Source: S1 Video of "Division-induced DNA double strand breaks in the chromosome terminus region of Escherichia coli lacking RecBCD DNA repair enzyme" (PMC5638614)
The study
The authors use whole-genome sequencing and live-cell fluorescence microscopy to examine the chromosome terminus region, opposite the replication origin, in E. coli recB mutants, which cannot repair DNA double-strand breaks through RecBCD.

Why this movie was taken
It is a basic time-lapse of the recB single mutant, starting from a cropped bacterium. Cells constitutively express yGFP-ParB (green), which binds a parS site inserted at ydeV, between dif and TerC in the terminus; each bound copy of the locus appears as a bright green focus, over weaker green in the cell body. The magenta surround is probably the bright-field image (not stated). Cells grow on an M9 glucose agarose pad at 30°C. One image every 10 min, 61 frames, about 10 h; the printed number is the frame number, not time. Scale bar 2 µm, in the first frame. White double arrows (pointing to foci) and yellow stars (marking selected cells) were added by the authors.

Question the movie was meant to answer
How do the number and position of terminus foci behave over time in individual recB cells and their descendants, and how do these cells grow and divide?

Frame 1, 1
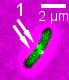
This is a single E. coli recB cell whose chromosome is tagged near the point opposite the origin. Constitutive yGFP-ParB diffuses through the cytoplasm and gathers on parS at ydeV, so a focus marks a terminus locus that is present and bound. From other work, two forks start at the origin and meet in the terminus, which is therefore copied last. MatP and the division machinery hold sister termini at midcell, and FtsK and XerCD acting at dif finish their separation as the septum closes. RecBCD normally processes double-strand ends and loads RecA for recombinational repair; without it, a broken end cannot be repaired this way and is open to degradation by other nucleases. The movie asks whether each descendant inherits and keeps its terminus, since a lasting loss of the focus would suggest missing DNA, and whether growth and division suffer.

The founder cell, about 3.6 µm long, appears to be late in its cycle. Two closely spaced foci, marked by the arrows, sit at midcell, so the ydeV locus has been replicated and its sisters have begun to part. The envelope narrows slightly there, probably early constriction. Nothing yet sets this cell apart from a healthy one approaching division.

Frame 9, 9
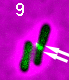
The founder's division gives two unequal fates: one daughter keeps its terminus and completes another round of replication, while the other loses it. Ten minutes on, septation was nearly or fully complete and each daughter held one ydeV focus, so both had received a copy. By frame 3, only ten minutes later, the starred daughter's focus was gone, and it has not returned. Its diffuse yGFP-ParB persists and its sister's focus stays bright, so lack of reporter or bleaching is unlikely; the parS DNA itself has probably been lost. Loss so soon after division suggests that terminus DNA broke around septum closure and, without RecBCD repair, was degraded by other nucleases, though the break itself is not visible.

The starred cell lengthens only from about 2.2 to 2.5 µm after frame 4, while its sister goes from about 2.3 to 3.4 µm. The sister's focus moved from the new pole to midcell and now appears as an adjacent pair, so its terminus has been replicated.

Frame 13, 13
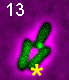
The lineage that kept its terminus repeats the same unequal division: both daughters inherit ydeV, then one loses it. The replicated loci stay together at midcell until the cell divides by frame 11, when each daughter has a focus, weaker than before, beside its new pole. Ten minutes later the starred daughter has none and still has none now, while its sister keeps a bright focus beside the new pole.

The starred cell's diffuse yGFP-ParB becomes brighter than its sister's, as expected if the protein is released from lost parS DNA; this argues against reporter shortage. Loss so soon after septation again fits a terminus broken around septum closure, perhaps where DNA was trapped, then degraded without RecBCD. Recurrence suggests that the surviving cell transmits a tendency to break, but two divisions cannot exclude independent accidents.

The first focus-less cell grows only to about 2.6 µm without dividing. The newly affected cell still lengthens, so losing the locus has not stopped growth at once.

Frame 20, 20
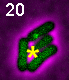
The surviving lineage loses its terminus on one side for a third time in a row, which strengthens the case for an inherited tendency to break over independent accidents. Its ydeV locus first moves from the new pole to midcell, where the focus becomes brighter and elongated by frame 18. By frame 19 the constricting cell has a bright focus on one side of the septum and a fainter one on the other, so the locus has been copied. One frame later the daughters have separated and the starred one shows no focus, although the marker hides one end. This puts the loss at or just after septum closure. A chromosome still connected across the septum could be cut at each division, leaving one intact copy to repeat the cycle.

The surviving cell grew from about 2.4 to 4.3 µm before dividing, so its replication and growth continue. The second focus-less cell reaches only about 3 µm and the first barely changes; neither divides. Lack of repair alone cannot explain this, because the dividing line lacks RecBCD too. In related work, degradation from dif through ydeV also removes the hipAB toxin–antitoxin genes, and the HipA toxin left behind blocks proliferation [PMC5862497]; that probably applies here.

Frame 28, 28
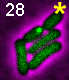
The surviving lineage loses its terminus on one side for a fourth consecutive division, as expected if a chromosome defect passes to the focus-bearing daughter. Its ydeV focus moves from near the pole to midcell, brightens there and by frame 26 splits into two equally bright, touching foci, so the locus has been replicated and its sisters are parting while the cell grows from about 2.6 to nearly 4 µm. By frame 27 the cell is deeply constricted or divided, with one focus against the septum and at most a faint extension toward the other daughter. In the next frame the starred daughter has none, while its sister keeps a bright focus at the new pole.

One of two visible copies thus disappears as the septum closes, but it is never seen inside the starred cell, so both copies going to its sister is possible. The recurrence still favours closure breaking DNA trapped across the septum, probably a linear arm attached to an otherwise circular chromosome, as proposed for recB mutants [PMC5862497], followed by degradation.

The older focus-less cells lengthen only slightly, and none of the three divides. The third's temporary fading probably reflects lost focus, not lysis.

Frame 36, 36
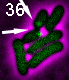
The surviving lineage has copied and shared its terminus again, and this time neither daughter has yet lost it. The ydeV focus leaves the new pole after frame 29, reaches midcell by frame 32 and resolves by frame 35 into two weaker foci flanking the constriction. Now the daughters bend apart at a nearly or fully closed septum, each with a focus near its new pole. The dimming fits yGFP-ParB shared between two parS copies, though a focus shift could contribute.

So ydeV sisters can separate and reach both daughters, which weakens misplacement of both copies as a general explanation for the losses. It does not show that both chromosomes are intact: after the founder's division, too, both daughters briefly held foci before one lost its own.

The lineage still divides about every 80–90 min, so one sound template evidently supports a near-regular cycle. The four focus-less cells regain no focus and do not divide; the newest lengthens only slightly.

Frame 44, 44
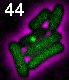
The surviving lineage loses its terminus on one side for a fifth consecutive division, ending the brief period when both daughters carried ydeV. The starred daughter's focus, distinct at clock 36, was gone one frame later and has not returned, while its sister kept one throughout. Because this daughter had visibly received its own copy, loss after inheritance fits better than both copies going to the sister, although retraction through a septum not quite closed cannot be excluded. The ten-minute timing again points to breakage around septum closure, then rapid degradation without RecBCD.

The sister lengthens about 1.4-fold, and its focus stays near the new pole until frame 41, is at midcell one frame later and then brightens. This repeats the earlier cycles. In other slow-growing E. coli the terminus also moves in one rapid step, coupled to separation of the origins and not needing MatP's link to the division machinery, which is thought to hold it at midcell afterward [PMC10657355]. The brightening could be unresolved sister copies or a focal shift.

The starred cell lengthens less. The older focus-less cells do not divide and have brighter diffuse yGFP-ParB than the survivor, perhaps because synthesis continues with little growth to dilute it.

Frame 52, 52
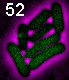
The surviving lineage divides and loses its terminus on one side for a sixth consecutive time, again after both daughters had received ydeV. The midcell locus resolves into two touching foci in frame 46, so it has been replicated before septation. A single focus sat at the deep constriction in frame 47, and as the daughters parted it was clear only beside the survivor's new pole. In frame 49 each daughter held a faint focus; by frame 50 the starred daughter's was no longer visible, and none is seen now that the marker no longer hides part of the cell. The second focus was unclear just after division, so a single-frame absence does not prove that both copies went to the sister. Loss after inheritance still fits terminus DNA broken around septum closure and then degraded without RecBCD.

The survivor's focus has already moved toward midcell but is dim. Diffuse yGFP-ParB also fades in the other cells, so bleaching or focal drift probably contributes.

This cycle took about 110–120 min, longer than before; crowding, light damage or chance could explain that. No older focus-less cell divides.

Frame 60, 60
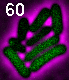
The surviving lineage divides again and, for the seventh consecutive time, seems to leave only one daughter with a detectable terminus. Its midcell ydeV focus recovers from near-invisibility to brightness by frame 55, so the earlier dimming was mostly loss of focus rather than bleaching. The locus broadens by frame 56 and by frame 58 is drawn out along the cell at the constriction, while the cell lengthens about 1.4-fold; this probably reflects replicated sister copies starting to part. By frame 59 the daughters have separated and swung sharply apart. One holds a faint focus near what is probably its new pole, clearer now, while the other has shown none in two consecutive frames.

A second focus is never clearly resolved here, so loss after inheritance, both copies going to one daughter and poor focus all remain possible. The earlier pattern favours closure again cutting DNA trapped across the septum, followed by degradation without RecBCD.

The six older focus-less cells still do not divide, so each cycle only replaces the dividing cell and adds one non-dividing cell, with divisions about 110 min apart lately; the population does not grow exponentially.

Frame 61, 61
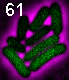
The two newest daughters hardly change in these last ten minutes, with any lengthening only a few percent and close to what can be resolved, and no cell divides. The focus-less daughter shows no ydeV focus for a third consecutive frame, so a lasting loss is more likely, although its weak diffuse yGFP-ParB could hide a dim or out-of-focus locus. Its sister's faint polar focus is now barely above the cytoplasmic signal. Earlier survivor foci dimmed and then recovered, so focal drift is more likely than loss of the second copy, but the movie ends before this can be checked.

The founder has therefore left eight cells after seven divisions, rather than the 128 expected if every descendant had divided each time. The six older focus-less cells remain intact and undivided, so proliferation has stopped in the cells that lost the locus, without visible lysis; loss of the neighbouring hipAB genes [PMC5862497] is a probable reason. One line's repeated losses fit an inherited chromosome defect, probably cut at each septum closure and left unrepaired without RecBCD, but breakage itself is never seen.

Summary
In this recB lineage, one founder gives a single dividing line that sheds a non-dividing cell at each division. The yGFP-ParB focus at ydeV moves from the new pole to midcell, where sister copies are often resolved before septation. Divisions occur at about 10, 100, 180, 260, 350, 460–480 and 580 min (frames 2, 11, 19–20, 27–28, 36, 47–49 and 59). In the first six, the second focus disappears between two consecutive frames, at or soon after septation, and never returns; the seventh seems to follow suit, but the movie ends soon afterward. The six older focus-less cells lengthen only about 1.3- to 1.6-fold, stay intact and do not divide, leaving eight cells at 600 min. A chromosome defect passed along the surviving line, perhaps a linear arm trapped and cut at each septum, would explain this, and is the model later proposed for recB mutants [PMC5862497]. Without RecBCD, the broken end would go unrepaired and be degraded. The movie shows focus loss, not breakage or degradation.

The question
The movie answers the question clearly for this lineage, but only partly for recB cells in general. A locus at midcell becomes two foci (frames 1, 9, 26, 35 and 46), and each daughter can receive one beside its new pole. One daughter then loses its focus: frames 2–3, 11–12, 36–37 and 49–50 show this best. In the third division, two unequal foci flank the septum before one disappears (19–20). In the fourth, two foci are resolved at midcell but only one is seen as the cell divides (26–28). The seventh shows only a locus drawn out at the constriction (58). The focus-bearing line grows and divides; focus-less cells lengthen little and do not divide. One lineage, without a recB⁺ control, cannot give frequencies or the cause. In population data, about 18% of recB divisions start such a loss and about 75% of these are transmitted, while under 1% of wild-type cells lack the focus [PMC5862497].

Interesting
Losses recur along one line, while each survivor can still copy its terminus. This could mean that one intact template carries a persistent broken arm. As far as poles can be followed, the survivor keeps the older pole in five of the six traceable divisions but not in the fourth, so the defect is not tied strictly to the old pole. Confidence in recurrence is high, in the mechanism moderate. Many pedigrees, a second marker near the origin and single-cell sequencing could test it.

Focus-less cells stay short instead of forming long filaments. RecBCD is needed for broken ends to induce SOS, so the SOS division block is not expected; arrest probably comes from loss of hipAB beside dif, because focus-less recB cells without hipAB mostly divide [PMC5862497]. The observation is firm, the cause inferred. Deleting hipAB in this strain, with an SOS reporter and a DNA stain, would test it.

Older focus-less cells end with brighter diffuse yGFP-ParB than the newest cells (frame 61), while the survivor's cycle lengthens from 80–90 to about 110–120 min. The first focus-less cell ends at roughly two thirds of its early brightness, whereas the dividing line falls about sevenfold, so older cells seem to retain signal that the dividing line loses. Dilution by growth with bleaching or falling synthesis could explain this; crowding or light damage could explain the slowing. Confidence is low to moderate. Free GFP, lower exposure and wild-type neighbours would test both.

